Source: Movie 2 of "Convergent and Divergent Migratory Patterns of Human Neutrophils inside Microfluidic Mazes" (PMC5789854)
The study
The authors load neutrophils isolated from healthy donors' blood into microfluidic mazes, which mimic confinement in tissue, and film how they move in gradients of single or combined chemoattractants (LTB4, fMLF, C5a, IL-8), with or without signalling inhibitors.

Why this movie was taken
It shows the response to one chemoattractant, C5a at 10 nM, with no inhibitor mentioned. Single panel, greyscale transmitted light (apparently phase contrast), 10X objective, 37 °C; no fluorescent marker is mentioned. The cell-loading channel, where cells start, appears to be at the left and the chemoattractant reservoir at the right (inferred from the paper's layout). Between them is a grid of square posts separated by 10 × 10 µm channels; the maze is about 550 µm long and 350 µm wide, with crossings 50 µm apart. The concentration rises from the entrance towards the reservoir. The printed clock runs from 0 to 178 min, about 2 min per frame (90 frames). No scale bar.

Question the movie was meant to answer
How do neutrophils enter and move through the maze in a C5a gradient, and where do they go over about 3 h?

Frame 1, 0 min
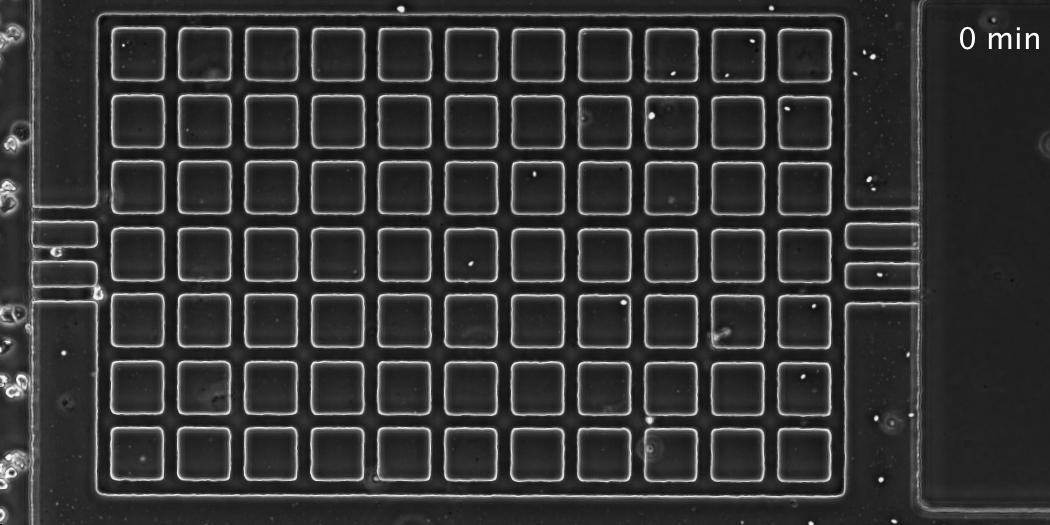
Human neutrophils wait in the loading channel, separated by a lattice of narrow passages from a source of C5a, the complement fragment that draws them to infection and injury. From other work, C5a binds C5aR1, a Gi-coupled receptor whose signalling through PI3K and Rac drives actin assembly at the front, while RhoA and myosin II contract the rear. A neutrophil compares receptor occupancy across its length, so a gradient can orient it. The 10 µm channels are close to a cell's own width, imposing confinement somewhat like tissue, and each crossing forces a choice of direction. C5aR1 binds C5a at nanomolar levels, so 10 nM could bring receptors near saturation close to the reservoir; whether cells keep their direction, wander or stop there is what the movie can test. Activated neutrophils can also release LTB4 and recruit others.

Recruitment has barely begun. Most neutrophils remain in the loading channel, many rounded and some clumped. One sits inside an entry passage and another has reached the mouth of a neighbouring one, while the lattice beyond and the visible part of the reservoir hold no clear neutrophils. Those two may already be responding to C5a, or loading flow may have carried them in; a single frame cannot distinguish these.

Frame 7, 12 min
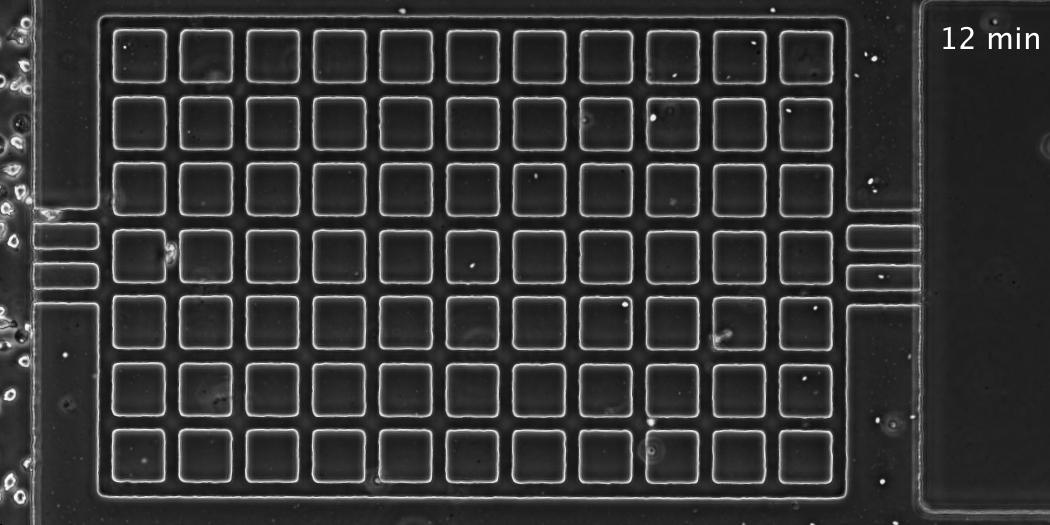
The neutrophils are now crawling actively, but their steering toward C5a is inconsistent. The leading cell leaves its entry passage, follows the first lattice channel toward the reservoir for roughly 50 µm in 8 min, then turns at the crossing into a channel perpendicular to the expected gradient. The second cell also reaches the lattice, but turns sideways and appears to re-enter the neighbouring entry passage, heading back toward the loading channel as other neutrophils push in. By 12 min only one neutrophil is clearly inside the lattice.

Loading flow could not easily produce such divergent, reversing paths, so these cells are probably driving themselves with actin-rich fronts and contractile rears, though flow may still have carried them in initially. The C5a gradient may still be shallow or developing this far from its source, leaving turns to internal polarity. Meanwhile the loading-channel clumps loosen and several cells become angular or elongated, consistent with activation or simply with adhesion and warming.

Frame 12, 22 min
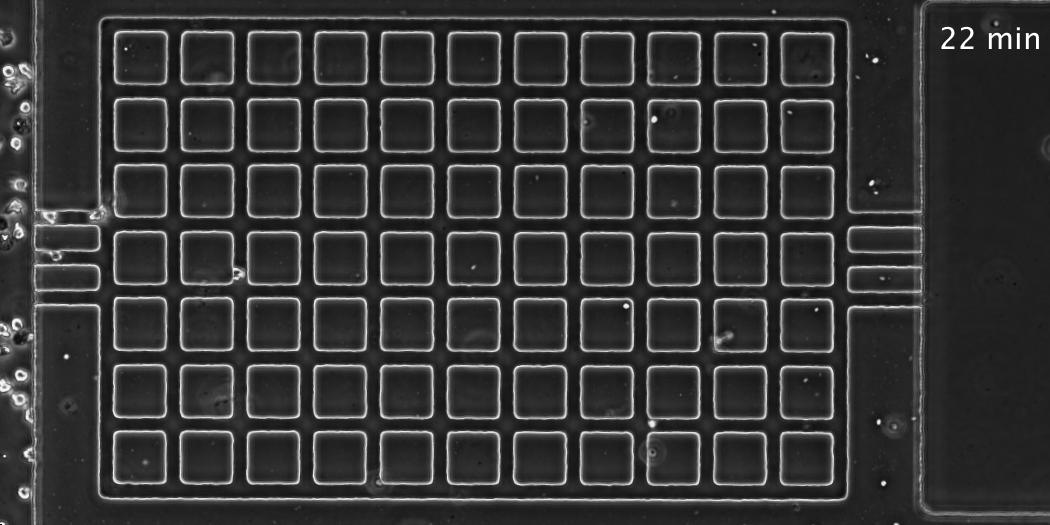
Neutrophil recruitment widens from one scout to a small following group, while the scout zigzags toward the C5a source. The leading cell leaves its first perpendicular channel, crawls about one post spacing toward the reservoir by 18 min, then turns sideways again at the next crossing. It keeps moving at roughly 5–12 µm/min, so its motility is sustained but much of its path is spent across the expected gradient. Probably its actin-rich front persists once committed to a channel, and a weak C5a difference across the cell only loosely biases its choice at crossings.

Behind it, the neutrophils crowding the upper entry passage advance little until 20 min; by 22 min one has reached the lattice end, another remains near the mouth, and a third has entered the neighbouring passage. A strengthening C5a gradient could explain this entry, as could easing of the crowding or attractants such as LTB4 released by neighbours; the movie cannot separate these.

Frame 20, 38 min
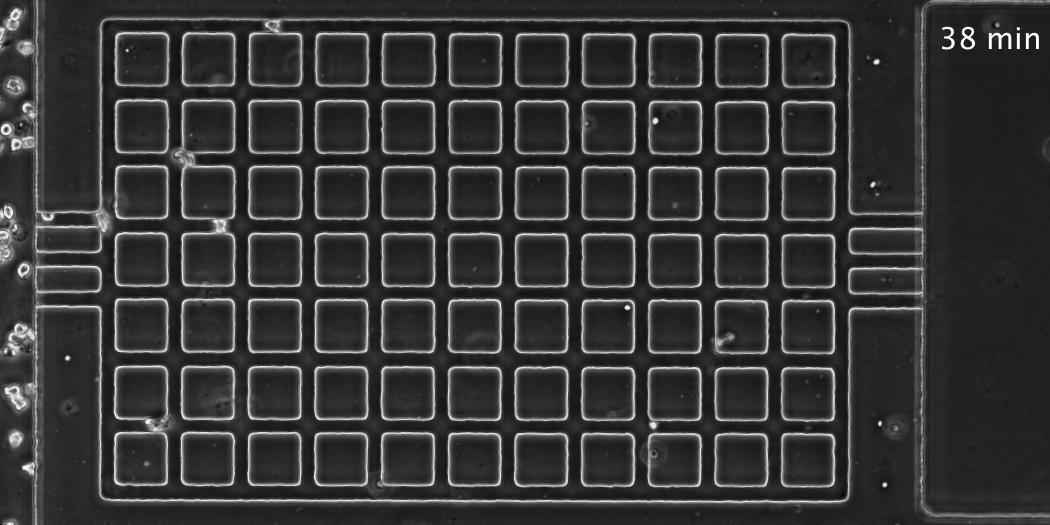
Recruitment now outpaces guidance: about five neutrophils occupy the lattice or its entrance, but they fan out along different routes. The scout stalls through repeated reorientation, moving back and forth in the same perpendicular channel from 22 to 36 min, then turning toward the entrance by 38 min. It probably keeps rebuilding its actin-rich front at alternate ends because the C5a difference across its body is too weak to stabilise one.

A follower overtakes it by sweeping along the outer wall, rounding the corner and heading toward the reservoir at roughly 15 µm/min, so motility itself is not limiting. Its long, unreversed path suggests persistent polarity, perhaps aided by the wall. Another neutrophil takes the opposite flank before turning inward, and a third climbs between the first two post columns. This divergence argues against followers tracking the scout, though LTB4 could still promote entry. One neutrophil lingers in the upper entry passage, and none has passed the third post column.

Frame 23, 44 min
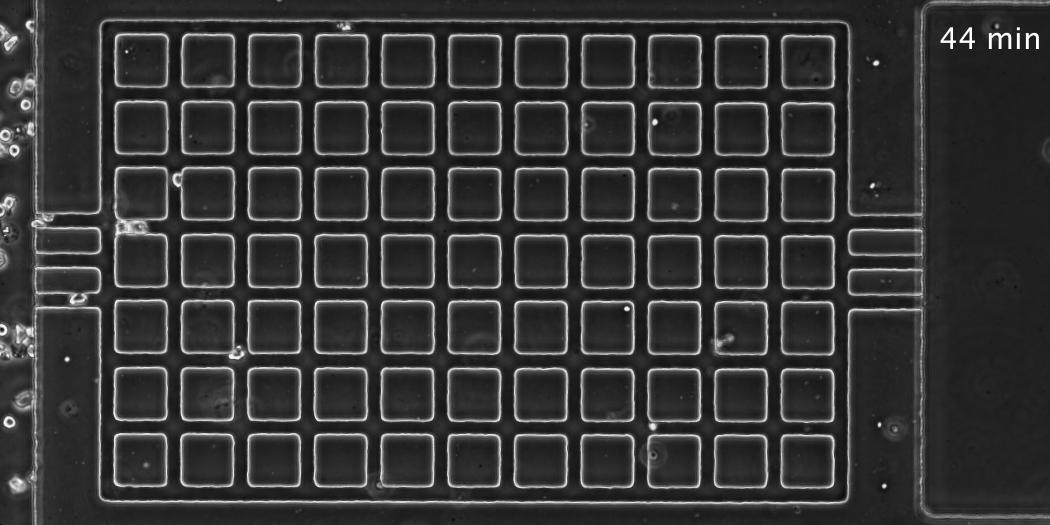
The neutrophils in this interval repeatedly lose and rebuild polarity, so C5a sustains motility more reliably than direction. The scout now retreats about 60 µm toward the entrance at roughly 10 µm/min. By 44 min it probably meets, head to head, a neutrophil that dipped into the middle entry passage at 40 min and re-emerged. A third cell, between the first two post columns, turns toward the reservoir, reverses within 2 min and rounds up.

Two others gain ground. The wall-following cell probes a side channel at 40 min, returns to the wall and becomes the first to pass the third post column. The lower cell crawls inward, rounds at a crossing at 42 min, then covers about 45 µm toward the reservoir in 2 min. Rounding followed by a run suggests that one actin-rich front collapsed before another took over, perhaps letting the weak gradient bias the new choice. Recruitment continues, with a fresh neutrophil advancing through the lowest entry passage.

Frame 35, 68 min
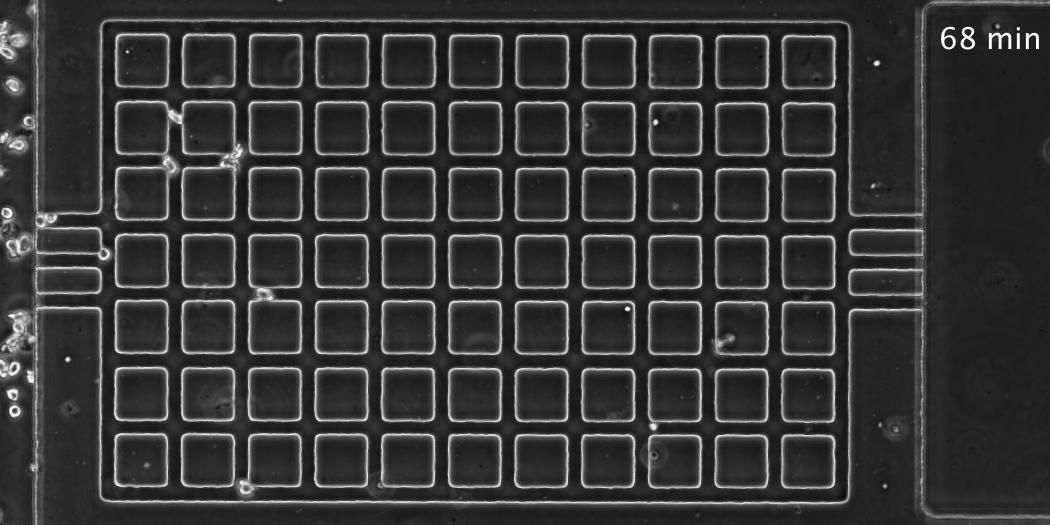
The neutrophils stay motile but lose ground, and one probably leaves the maze: C5a is not holding their polarity toward the source. The lower cell, which had just run inward, turns back at 46 min, crawls about 120 µm straight along a row into the lowest entry passage by 52 min (about 20 µm/min) and is gone by 54 min, presumably back in the loading channel. The wall-following cell passes the fourth post column by 48 min, the deepest advance so far, then appears to retrace three columns at roughly 10-15 µm/min, so its earlier run reflected persistence more than reliable guidance. Another neutrophil reaches the fourth column by 64 min, then retreats about 50 µm in 4 min. A third zigzags to the opposite wall with little forward progress.

At 68 min three or four neutrophils are gathered within about one post spacing, near the second column. LTB4 released by neighbours could draw them together, but chance meetings are equally possible. C5aR1 desensitisation or a shallow or fading gradient could explain the reversals. Near the entrance, one neutrophil stays rounded and parked from 52 min, probably unpolarised, and few newcomers get past the upper passage.

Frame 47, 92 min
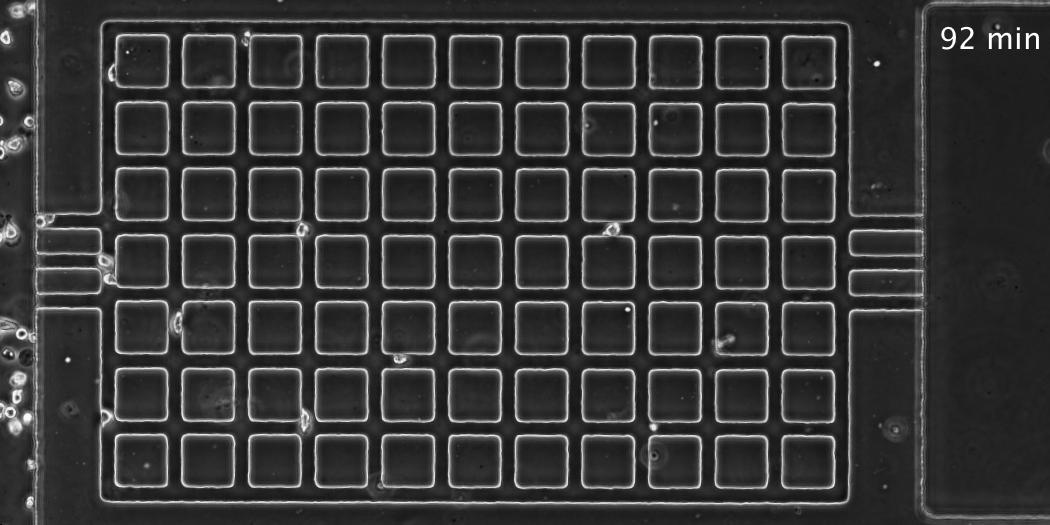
The C5a gradient now seems to steer some neutrophils while leaving others wandering, and recruitment resumes. One cell, apparently from the gathering near the second column, leaves by 72 min and zigzags to the eighth column by 92 min, gaining nearly 300 µm at about 12 µm/min. Unlike earlier leaders, it resumes heading toward the source after each sideways leg. Its front is probably re-biased at each crossing, perhaps because C5a is steeper nearer the reservoir, though unusually persistent internal polarity could look similar. Around 70-76 min two newcomers enter, one through the lowest passage and another squeezing past the parked cell in the middle one. The first then sweeps inward at over 20 µm/min (76-80 min), so a freshly recruited cell can be fast and well directed. It meets another cell at 82 min, and one of the two slows beside the fifth column.

The rest show motility without progress: one shuttles around the third column, and another retreats along the lower wall to the entrance side. The gathering disperses within minutes, arguing against a sustained LTB4-driven swarm. The long-parked neutrophil is finally displaced by 92 min, either by polarising or being pushed by a newcomer behind it; about ten neutrophils now occupy the lattice, counting these two beside the passages.

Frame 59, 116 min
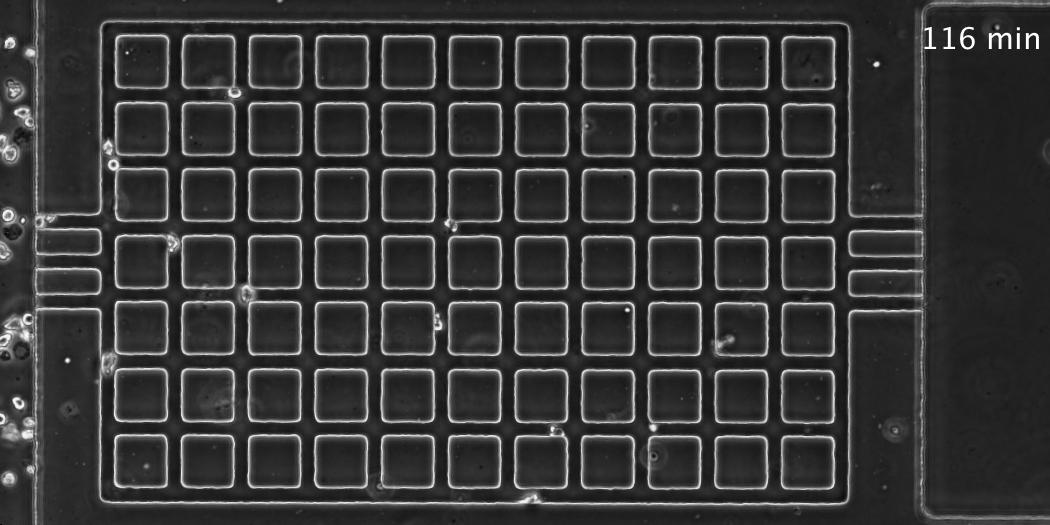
The neutrophils stay motile, but even the cell nearest the C5a source loses its direction. The leader passes the ninth column by 96 min, turns sideways, then zigzags back to the fifth–sixth column by 116 min, about 185 µm of retreat. Because it resumes heading away from the source after sideways legs, my earlier suggestion that a steeper gradient steers it now looks weaker; persistent polarity could explain both runs. Alternatively, near-saturating C5a could have blunted its sensing or desensitised C5aR1.

Its motility machinery is evidently intact, and three others advance meanwhile, so a maze-wide collapse of the gradient is unlikely to be the whole cause. One, apparently the cell that had retreated to the entrance side, now travels about 250 µm inward along the lower wall and then diagonally. Others shuttle along the entrance wall or linger at one crossing.

The two neutrophils beside the entry passages polarise and disperse into the lattice, but a rounded pair stays lodged in the upper passage mouth. About ten cells occupy the maze at both ends of this interval, so recruitment has probably stalled.

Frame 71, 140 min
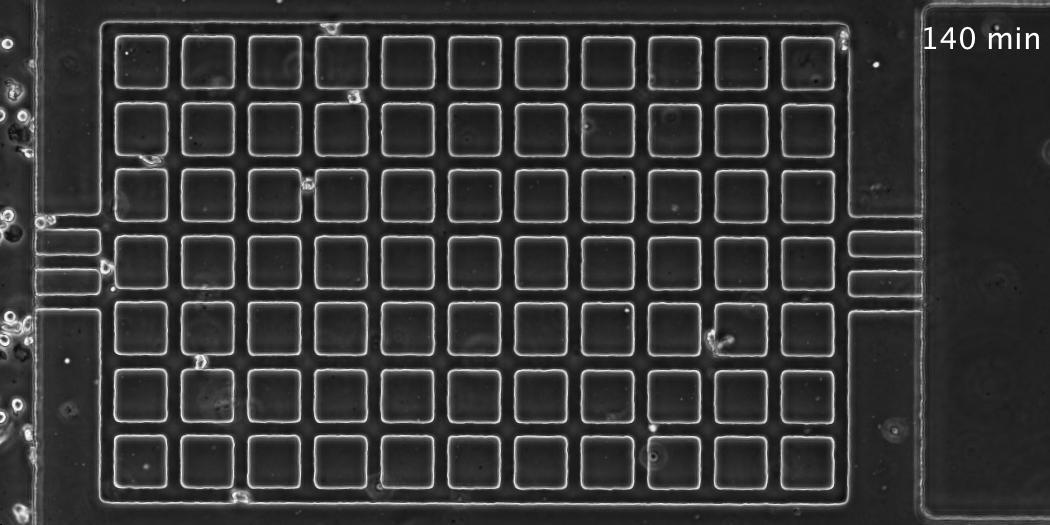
The neutrophils keep crawling vigorously but now split into opposite directions, so C5a has still not produced a shared heading. One crosses from the seventh–eighth column to the reservoir-side wall at roughly 20 µm/min, the deepest advance so far, yet ends in the corner away from the outlets. A second gains over 100 µm, more slowly, and reaches the edge of the tenth column.

Meanwhile, both neutrophils last seen near the fifth column turn back. One runs nearly straight down a row to the loading end of the lower entry passage by 132 min and is gone by 134 min, so it has probably left the maze, as one did at 52–54 min. A small particle moves inward through the middle passage at that time, about 35 µm in 2 min, then drifts at only about 3 µm/min once inside the lattice; this weak inward flow argues against passive washout. Reverse migration is known from other neutrophil studies; here C5aR1 desensitisation or simple polarity persistence along an open channel could explain it.

Another retreats into the upper passage, then re-enters. The rounded pair stays lodged there, and no clear newcomers arrive, supporting stalled recruitment.

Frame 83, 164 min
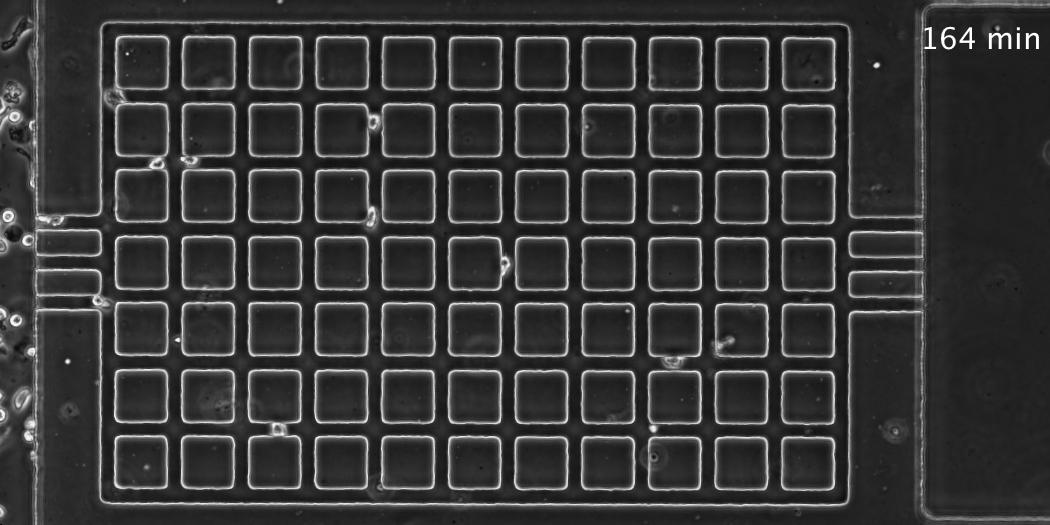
The neutrophils remain motile but still do not settle near the C5a source, and the deepest one now gives up its advance. It leaves the corner of the reservoir-side wall at about 25 µm/min, zigzags back and by 164 min sits between the sixth and seventh columns, roughly 250 µm farther from the source. It is at least the second cell to approach the source and retreat at full speed, which fits saturated or desensitised C5aR1 leaving a strong motor without a compass. A fading gradient or rebound from a dead end remains possible. The other deep cell falls back about 45 µm from the edge of the tenth column by 146 min, then shuttles around the eighth and ninth columns.

Nearer the entrance, several neutrophils reverse within one or two posts, and briefly neighbouring cells separate again, giving no sign of swarming. About nine occupy the lattice at both times. One backs into the lower passage by 146 min and leaves the passage itself by 148 min; it or a replacement re-emerges by 152 min. Cells in the upper passage mouth elongate without clearly entering, so net recruitment remains stalled.

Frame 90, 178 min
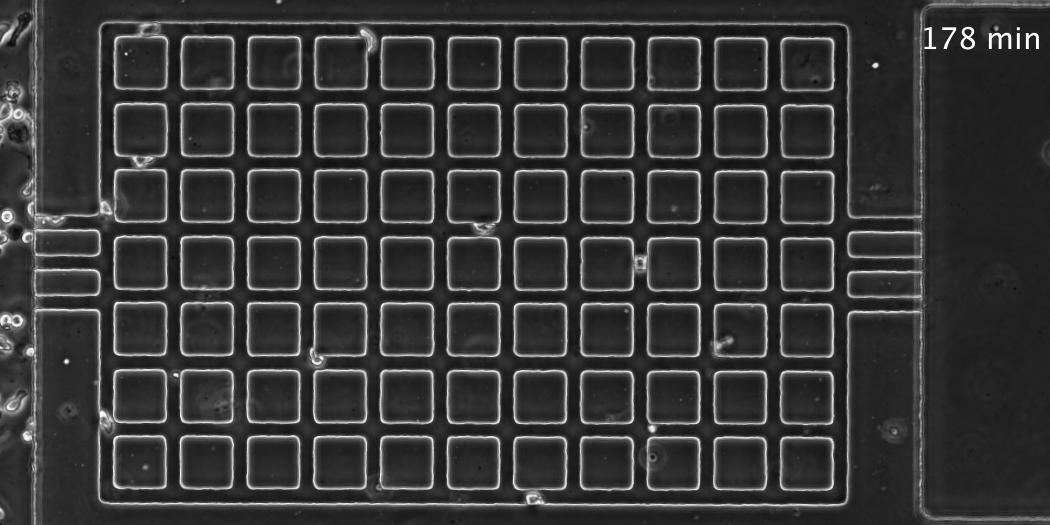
The neutrophils end the movie still motile and still without a shared heading. Much of their crawling in this interval runs across the expected gradient: the cell that abandoned the reservoir-side corner travels about 170 µm along one inter-post channel to the lower wall by 176 min (roughly 14 µm/min), and the deepest cell stays between the eighth and ninth columns, mostly changing rows. One neutrophil zigzags about 80 µm toward the source, while two others advance briefly and then turn back. Near the entrance, one leaves the lower passage mouth along the entrance wall, and another returns to the upper passage's lattice end, while the long-lodged cells still hold its loading-side mouth.

About nine cells remain in the lattice, and none entered the outlets or the visible part of the reservoir over 178 min. C5a thus accompanies sustained motility and limited recruitment but unreliable guidance, probably because receptor saturation, desensitisation or a shallow gradient leaves internal polarity dominant. Without a no-C5a control or a gradient measurement, the movie cannot separate these causes, nor show how much motility C5a itself drives.

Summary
Neutrophils sense C5a through C5aR1, known from other work to drive actin assembly at the front, while myosin contracts the rear. At 0 min most wait in the loading channel, with two at the entry passages. By 12 min one scout is crawling inside the lattice and turning sideways at crossings. By 38 min about five neutrophils have fanned out along different routes. Several repeatedly lose and rebuild polarity; one runs back and probably leaves by 54 min, and by 68 min three or four gather near the second column, dispersing within minutes. Newcomers enter around 70-76 min, one sweeping inward at over 20 µm/min. Another cell zigzags past the ninth column by 96 min, then retreats about 185 µm by 116 min. A third reaches the reservoir-side wall by 140 min but is back between the sixth and seventh columns by 164 min. Occupancy levels off at about nine or ten cells from 92 min. The motor persists, with median speed staying near 10 µm/min, while steering fades: net progress toward the source is about a third of the path in the first 44 min (partly because cells start at the entrance edge), about an eighth between 44 and 140 min, and none after 140 min. Internal polarity probably outweighs a weak or saturating C5a signal.

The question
The movie answers this partly. Neutrophils enter singly or in small groups through the narrow passages, mostly during the first 90 min, then zigzag, run along walls, pause and reverse. They spread through the lattice, remain commonest in its entrance half, and none enters the outlets or visible reservoir; at least two probably left by the loading side (52–54 and 132–134 min). Frames at 38 and 68 min show the spreading and brief gathering, 140 min the deepest advance, and 178 min the final scatter of about nine cells. In the study's LTB4 (10 nM) movie, many neutrophils cross the same kind of maze and begin reaching the reservoir by about 42 min, so the posts alone do not prevent arrival. That run also had far more cells in the maze, so the attractant may not be the only difference. Why guidance fails stays unanswered: the C5a gradient is not visible, there is no C5a-free control, and few cells enter.

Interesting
Neutrophils that approach the source retreat at full speed (96–116 and 140–164 min). This is unexpected because C5a is usually classed as an "end-target" attractant that overrides LTB4 (PMC9038224). C5aR1 saturation or desensitisation could remove direction while sparing the motor; in mouse neutrophils GRK2, which silences the LTB4 receptor, has little effect on C5a receptors (PMC9038224), so another route might be needed. I am confident of the retreats, though identities rest on 2-min tracking, and unsure of the cause. Lower C5a doses, a fluorescent tracer for the gradient and C5aR1 internalisation imaging would test it.

Recruitment stalls after about 92 min, although many neutrophils remain in the loading channel and a rounded pair stays lodged in the upper passage. Plugging, desensitisation or a fading gradient could explain this. The plateau is clear, the cause is not; wider entrances or refreshed C5a would separate these.

The gathering at 68 min disperses rather than growing into a swarm. LTB4 relay may be absent or too weak at this cell density, or the meeting was chance. My confidence is low, from one event; BLT1 blockade, an LTB4 assay and higher cell loading would help.

